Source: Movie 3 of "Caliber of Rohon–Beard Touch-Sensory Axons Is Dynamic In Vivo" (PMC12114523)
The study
The authors label single Rohon-Beard neurons, touch-sensing cells whose peripheral axons branch in the skin, in live, anaesthetised zebrafish embryos. They use super-resolution microscopy to measure axon caliber (cross-sectional diameter) at different places and times.

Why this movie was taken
It is part of the basic description of caliber over time in the proximal part of the peripheral arbor in the tail. No treatment is described for these recordings. The neuron carries the membrane marker EGFP-CAAX, so signal outlines the axon; it appears dark on a light background. Airyscan imaging (LSM 980), one frame every 5 min; time-lapses of this kind began at 28-31 hours post-fertilization and typically ran 1-2 h. The exact age for each clip is not given. The file appears to be a series of short clips introduced by text cards, so the axon and clock may change between clips. Minutes are printed in the image. Scale bar 2 µm.

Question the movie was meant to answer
Does the width or outline of an axon segment change over minutes, and if so, where and in what way?

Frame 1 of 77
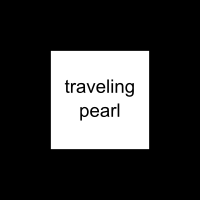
A Rohon-Beard neuron carries touch from the skin to the spinal cord through a peripheral axon that leaves the cord and branches among epidermal cells. Its caliber reflects a balance: microtubules, neurofilaments, organelles and cytoplasm fill the axon from within, while membrane tension and the actin-spectrin cortex, with its myosin, squeeze it from outside. Caliber matters because a wider axon has lower internal resistance, so it conducts spikes faster, and it leaves more room for transport. In other neurons, axons are often not smooth cylinders but carry swellings, sometimes called pearls, joined by thinner necks, and large cargoes can stretch the membrane briefly as they pass.

EGFP-CAAX is anchored to membranes by its lipid tail, so it should trace the axon's outline, though internal membranes may carry some signal too. The recordings ask whether that outline holds steady over minutes or changes locally.

No axon is visible yet, so the neuron's state cannot be judged. The opening card reads "traveling pearl", the authors' name for a swelling that shifts along the axon. If so, the swelling should move while the axon behind it narrows again. Moving cargo, or cytoplasm displaced by cortical contraction, could probably produce this; a membrane label alone may not separate them.

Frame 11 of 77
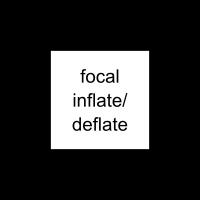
The axon's caliber changes locally within minutes, while much of its length stays near its resting width of about half a micrometre. At 5 min it is only slightly uneven. By 10 min one stretch is bulging, and by 15 min it is about 0.8 µm wide, its EGFP-CAAX-lined sides parted around a paler interior. About 3 µm along, a smaller one-sided bulge at 10-15 min becomes a fuller, two-sided swelling at 20 min. By then the first stretch has narrowed to under 0.6 µm, leaving a shoulder about 1.3 µm nearer the second site. By 25 min the second swelling has gone and the axon is nearly even again.

The authors read this as a travelling pearl: probably cytoplasm or unlabelled cargo pushed along, with the elastic cortex recoiling behind it. The shifted shoulder fits that. Because the second site was already bulging at 10 min, one region deflating as its neighbour fills fits too, and 5-min sampling, with the axon possibly sliding along its length, cannot separate them. The intense label beyond the swelling at 20 min may be internal or folded membrane.

The next card, "focal inflate/deflate", announces swellings that should grow and shrink in place, implying local control of volume or cortical tension.

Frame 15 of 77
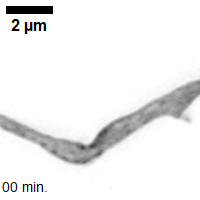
This axon starts the clip already uneven in caliber, so its cortex and contents hold different widths over a few micrometres. It is about 0.55 µm wide at one end and widens to roughly 0.8-0.9 µm just before a sharp bend. It narrows at the inner corner, then continues at about 0.8 µm. This is the baseline at 00 min, and with no earlier frame of this segment no inflation or deflation can be claimed yet.

EGFP-CAAX is densest along the inner side of the bend, probably because membrane is folded or seen edge-on there, though local membrane accumulation is possible. The bend itself may reflect the axon's path around skin cells.

Farther along, the axon flares to about 1 µm where a thin, faint process leaves one side. That triangular base suggests a filopodium or young branch, which would probably be actin-supported, rather than a simple pearl. A focal change should widen and narrow one site while its neighbours hold their width.

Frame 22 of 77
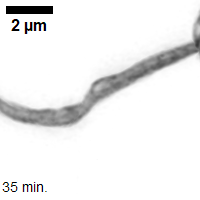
The axon inflates and deflates one short stretch just past the bend, partly at the expense of the shaft beyond it. By 5 min that stretch has bulged on one side from about 0.9 to 1.2 µm, while the shaft a few micrometres farther along slims from about 0.8 to 0.6 µm. By 10 min the bulge is down to about 1 µm and the shaft is refilling, so cytoplasm was probably gathered from the shaft and given back. That exchange is not the rule: at 25 min bulge and shaft are both wide, and at 30 min both are slim. At 35 min a small bulge with a pale, EGFP-CAAX-lined interior sits at the same site. No matching swelling marches away along the axon.

The bend stays narrower than the bulge but varies, from about 0.45 µm at 10 min to 0.8 at 25 and 0.55 at 35, so it probably restricts the flow of cytoplasm more at some times than others. The pale interior could be a vacuole, unlabelled organelle or cytoplasm. Intense paired puncta, perhaps endosomes, lie on the other side of the bend at 10 min and are gone by 15 min; where they went is not resolved.

The thin process on the triangular flare is gone by 5 min, with a small spur near the edge of view at 10 min. That fits a retracting filopodium or the axon sliding along its length.

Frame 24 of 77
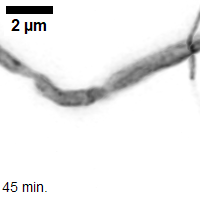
The axon spreads the swelling past the bend along that limb and then pinches at a second place. The pale, EGFP-CAAX-lined interior seen at 35 min is gone by 40 min, yet the limb a few micrometres on has widened from about 0.7 to 0.9 µm and stays so at 45. Its contents therefore probably moved along the limb instead of leaving it, which fits transient fluid or cytoplasm better than a stable vacuole, although a focus change could hide the pale interior.

On the opposite side of the bend, a shallow one-sided notch at 40 min lies where, by 45 min, the axon has narrowed from roughly 0.6 to 0.35 µm. With the neck at the bend, this leaves a wider segment about 3 µm long between two constrictions. Local actomyosin tightening probably contributes; in rat neurons the actin-spectrin cortex contains active myosin II and controls axon diameter (PMC7105375). Displaced cytoplasm or pressure from skin cells could do the same. A dense membrane patch beside the new neck may be a stalled endosome or folded membrane.

A thin process crosses or joins the far limb at 45 min; it could be a filopodium or a passing axon.

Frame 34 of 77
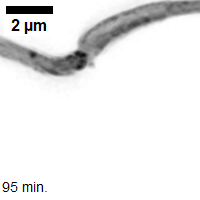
The axon repeatedly resets the width of the limb just past the bend. That limb thins to about 0.55 µm at 55 min, widens to about 0.9 at 60, slims again at 70, then fills into a blunt club about 1.1-1.2 µm wide by 85 min and is still broad at 95, with EGFP-CAAX-lined sides around a paler interior. The swelling is widest against the bend, but the shaft beyond is also broad, about 0.9 µm or more, at 85 and 95. So the limb often fills as a whole, with the bend as its widest site. Fluid held up at the neck, or a locally slack cortex, could produce this.

The bend also sharpens into a step with a narrow neck, perhaps through pulling by shifting skin cells or axonal tension. Dense EGFP-CAAX gathers at the bend, on the side opposite the swelling: a punctum at 60 min, several at 70, an intense rounded body at 80 and a cluster at 95. Endosomes or other membrane cargo probably stall there, although crumpled membrane fits too.

The second neck persists to 60 min and then relaxes. At 90 min a neck of about 0.5 µm appears nearer the bend, isolating a dense bead, and by 95 min it has reopened to about 0.75 µm. Such pinches therefore form and relax within an interval or two.

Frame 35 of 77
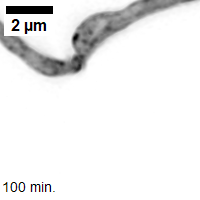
The axon gathers the swelling past the bend into a rounder, more focal bulge. Within 5 min that stretch goes from a blunt club about 1.1 µm wide to about 1.3 µm, while the shaft a few micrometres beyond slims from about 0.9 to 0.8 µm. Cytoplasm was therefore probably redistributed toward the neck, perhaps by cortical tightening in the shaft, although a locally slackening cortex would also draw fluid in.

On the other side of the bend, the axon pinches again, to about 0.6 µm where it was about 0.9 µm at 95 min. This isolates a small bead about half a micrometre long between two necks, so constriction here is again local and fast.

The dense EGFP-CAAX cluster is dispersed or reduced: weaker label remains in the bead, and an intense punctum now lies against the bulge's membrane, with fainter ones inside. Some endosome-like cargo may have squeezed through the neck, which would make it a slow passage rather than a block. The sampling cannot trace individual puncta, so new membrane folding at the bulge's edge remains possible.

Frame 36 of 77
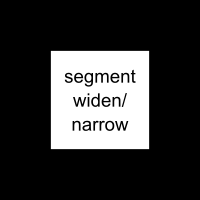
No axon is visible on this card, so the bend clip ends with its bulge still inflated at 100 min, and whether that swelling would have emptied again stays unknown. Across that clip the axon swelled most at one site beside the bend and pinched at short necks, which supports local control. The limb beyond the bulge tended to widen and slim with it, however, so part of the change is shared over several micrometres.

The new card, "segment widen/narrow", names a third behaviour: a whole stretch of axon changing width together instead of one bead. That would need a cause acting over a longer distance, probably cytoplasm shifting in bulk between regions, a change in cortical tension along the stretch, or pulling that stretches and thins the axon. Slow addition of cytoskeleton is less likely if the change reverses within minutes.

The useful test is whether both sides of the axon part or close in step along several micrometres, and whether a neighbouring stretch changes the opposite way, which would favour moved volume. EGFP-CAAX reports only the outline, so it cannot identify the force.

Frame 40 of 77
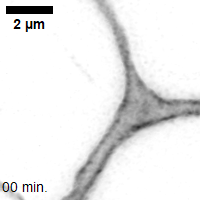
The axon begins this clip at a branch point, where three limbs of unequal caliber share one pool of cytoplasm. The junction spreads into a triangle with smoothly concave sides, a shape expected where tension along the limbs pulls on a continuous membrane and cortex. One limb is only about 0.45 µm wide, while the other two are roughly 0.65-0.8 µm, with EGFP-CAAX-lined sides around a paler interior. Each limb can therefore hold its own width despite the open connection, probably through differences in cytoskeletal content and cortical tension.

Dense EGFP-CAAX along the edge between the two wider limbs may be folded or edge-on membrane, or membrane cargo pausing at the fork. The parent limb cannot be identified from this view.

This is the 00 min baseline, so no widening or narrowing can be claimed yet. If volume moves through the fork, one limb should thin as another, or the triangle, fills; a limb changing alone would point to local cortical control or exchange beyond the field.

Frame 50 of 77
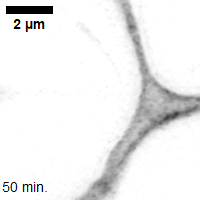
The axon thins one whole limb at the fork, narrowing a stretch about 3 µm long rather than a single bead. The thin limb first widens, from about 0.45-0.5 to 0.6 µm by 20-25 min, then narrows to about 0.4 µm by 40 min and is still slim at 50. It also becomes straighter, so pulling along the limb probably contributes; in fly axons, raising lengthwise tension reduces diameter (PMC5660205). Cortical tightening alone would fit too.

The neighbours do not clearly pass the volume test. Measured from the fork's centre, the mouth of one wide limb is no slimmer at 25 min, when the thin limb is widest, than at 35, when it is slim. The fork's triangular body shrinks along with the thin limb, from about 1.95 to 1.7 µm across by 40 min, instead of taking up its volume. The third limb carries an irregular bulge that comes and goes, and is broad with a pale interior at 40 min. Exchange with axon outside the field cannot be excluded.

The dense EGFP-CAAX patch compacts toward one limb's mouth at 25 min, disperses by 40 and partly returns by 50, which favours mobile membrane cargo or transient folding over a fixed edge-on view.

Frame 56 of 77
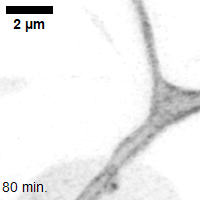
The thin limb at the fork refills and empties within two sampling intervals, so its caliber is reversible rather than settling thin. It widens along several micrometres from about 0.4 to 0.6 µm at 55 min and is back at about 0.4 µm by 60. At 70 min only its outer part widens again, to about 0.6 µm, and by 75-80 it is slim throughout. The neighbouring limbs and the fork's body show no clear opposite change at 55 min, so volume handed across the fork is not supported. A passing drop in cortical tension along the limb, or cytoplasm arriving from beyond the field, fits better, and such quick reversal argues against slow cytoskeletal loss or steady stretch.

The third limb holds a bulge between its fork end and a neck farther along. It is a pale oval at 60 min, bulges again at 70, and is a longer segment with parted EGFP-CAAX-lined sides at 80.

The dense membrane patch at the fork has largely dispersed by 80 min, again favouring mobile cargo or folding. A broad, faint rounded body appears under the third limb at 75-80, perhaps a neighbouring skin or immune cell, with a punctum beside the axon, possibly a bud or debris.

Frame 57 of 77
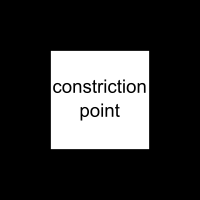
No axon is visible on this card, so the fork clip ends at 80 min with its thin limb still slim, about 0.4 µm, while the other two stay wider with parted EGFP-CAAX-lined sides. Across that clip, one limb changed width over several micrometres and reversed within minutes, without a matching opposite change in its neighbours.

The new card, "constriction point", names a fourth behaviour: the axon narrowing at one short site. The necks in the bend clip already looked like this, and at least one reopened. A local ring or patch of actomyosin could probably tighten the cortex there, as could a skin cell pressing from outside, or a gap in organelles and microtubules that lets membrane tension draw the axon in.

A neck that stays put while its flanks swell and shrink would favour a fixed local restraint; one that drifts would suggest the gap between moving swellings. Membrane puncta collecting beside it would hint at hindered transport, though EGFP-CAAX shows neither myosin nor microtubules.

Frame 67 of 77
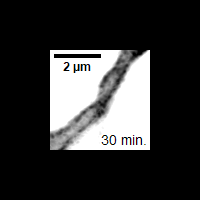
The axon keeps a constriction at one bend throughout, and this neck belongs to the fork's third limb, whose outline in the previous clip matches this one at every printed time. At 5 min the neck is about 0.7 µm wide, notched mainly on the inner side, between limbs of roughly 0.8-0.85 µm. By 15 min the side away from the fork fills to about 0.9 µm as the fork-side limb slims to about 0.7, which may be cytoplasm or cargo squeezing through. The notch is sharp again at 20 min, and by 25-30 min the neck is a little tighter, about 0.6 µm.

The neck does not run off along the axon, although its distance from the fork's centre shortens from about 4.3 to 3.7 µm as the limb shifts. That favours a local restraint over a gap between travelling pearls. Cortical actomyosin probably contributes, but a skin cell or the bend itself could also hold it. Skin membrane domains often line these axons by 32 hours, before full wrapping (PMC6450671).

Dense EGFP-CAAX stays near the neck while its pattern changes, fitting slowed membrane cargo or folded membrane. Puncta along the fork-side limb at 15-20 min are fewer by 30, so transport is probably not blocked.

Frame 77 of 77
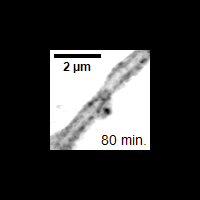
The axon keeps its constriction and slowly tightens it while the limbs around it fill and empty, which favours a local restraint. Its distance from the fork now stays within about 3.0-3.7 µm. The fork-side limb is about 0.9 µm wide at 40 min, slims to about 0.65 by 45, and at 55 carries only a short bead between two narrow points, when the limb on the other side is slim too. It refills by 60-65, forms an oval at 70, and is broad and pale inside at 80. The neck wavers between about 0.6 and 0.7 µm up to 60 min, then tightens to roughly 0.5-0.55 µm by 70-80. The bend has largely straightened by then, so my suggestion that the bend itself holds the neck is weakened. A cortical actomyosin band, or pressure from a skin cell, remains likelier.

By 80 min a rounded bud about 0.5 µm across, with a dense EGFP-CAAX punctum, sits on the axon's side just below the neck. A punctum lay at the neck at 70, so stalled membrane cargo may be bulging out. Faint label already lay on that side at 60 min, so it may instead be a small protrusion coming into focus, or attached debris. No continued growth or shedding is seen before the clip ends.

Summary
A Rohon-Beard axon probably sets its caliber by balancing its cytoplasm, organelles and microtubules against membrane tension and an actin-spectrin cortex. Here that balance shifts locally and reversibly within minutes. In the first clip, a swelling grows to about 0.8 µm by 15 min and subsides by 20 while a site about 3 µm away fills; by 25 min both are nearly gone. In the second, the axon inflates and deflates beside a narrow bend, reaching about 1.2 µm at 5 min and 1.3 µm at 100, and short necks on the other side form and relax. In the third, one limb of a fork widens to about 0.6 µm at 25 and 55 min and thins to about 0.4 µm by 40 and 60. In the last, a neck persists while its flanks fill and empty, and tightens from about 0.7 to 0.5 µm over 80 min. The last two clips are the same recording: the neck lies on the fork's third limb, and the outlines match at every time. The four clips therefore show at most three axons.

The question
Yes, the axon's outline changes over minutes, and the movie shows this clearly. The changes include swellings beside a bend (frames 15-35), a limb several micrometres long widening and narrowing (frames 40-56), and a persistent neck that slowly tightens (frames 61-77). Movement of a pearl (frames 7-10) is only partly shown, because 5-min sampling cannot separate travel from one site emptying as another fills. Where changes occur is answered only for a few chosen segments, mostly beside necks and at a fork. The causes are not answered, since EGFP-CAAX shows outline but not force or contents, and focus shifts may affect some widths.

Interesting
1. "Focal" and "segment" changes may be one process. Past the bend, the bulge sometimes grew as the shaft beyond slimmed (5 and 100 min), but over the clip the two tended to widen together. At the fork, the thin limb changed without a measurable opposite change in its neighbours. Confidence is moderate. Faster volumetric imaging with a cytoplasmic fluorophore, photoactivated in one limb, would show whether volume moves or cortical tension changes along the stretch.

2. Dense EGFP-CAAX puncta often sit beside necks, so narrow sites may slow membrane cargo. Confidence is moderate for the association and low for the cause, as folded membrane could look alike. Imaging Rab5, Rab7 or LAMP1 markers with the membrane label at seconds per frame would show whether cargo pauses there.

3. A bud with a dense punctum lies beside the neck at 80 min, where a broad, faint rounded body, perhaps a skin or immune cell, has appeared beneath the axon. In a wider recording from the same study, a similar faint body lies under another axon for about half an hour, with a dense punctum or short spur near its edge in several frames. It might press on the axon or take up membrane, but confidence is low and their depths are unknown. Labelling keratinocytes and macrophages, and imaging longer in three dimensions, would test contact, uptake or regrowth.

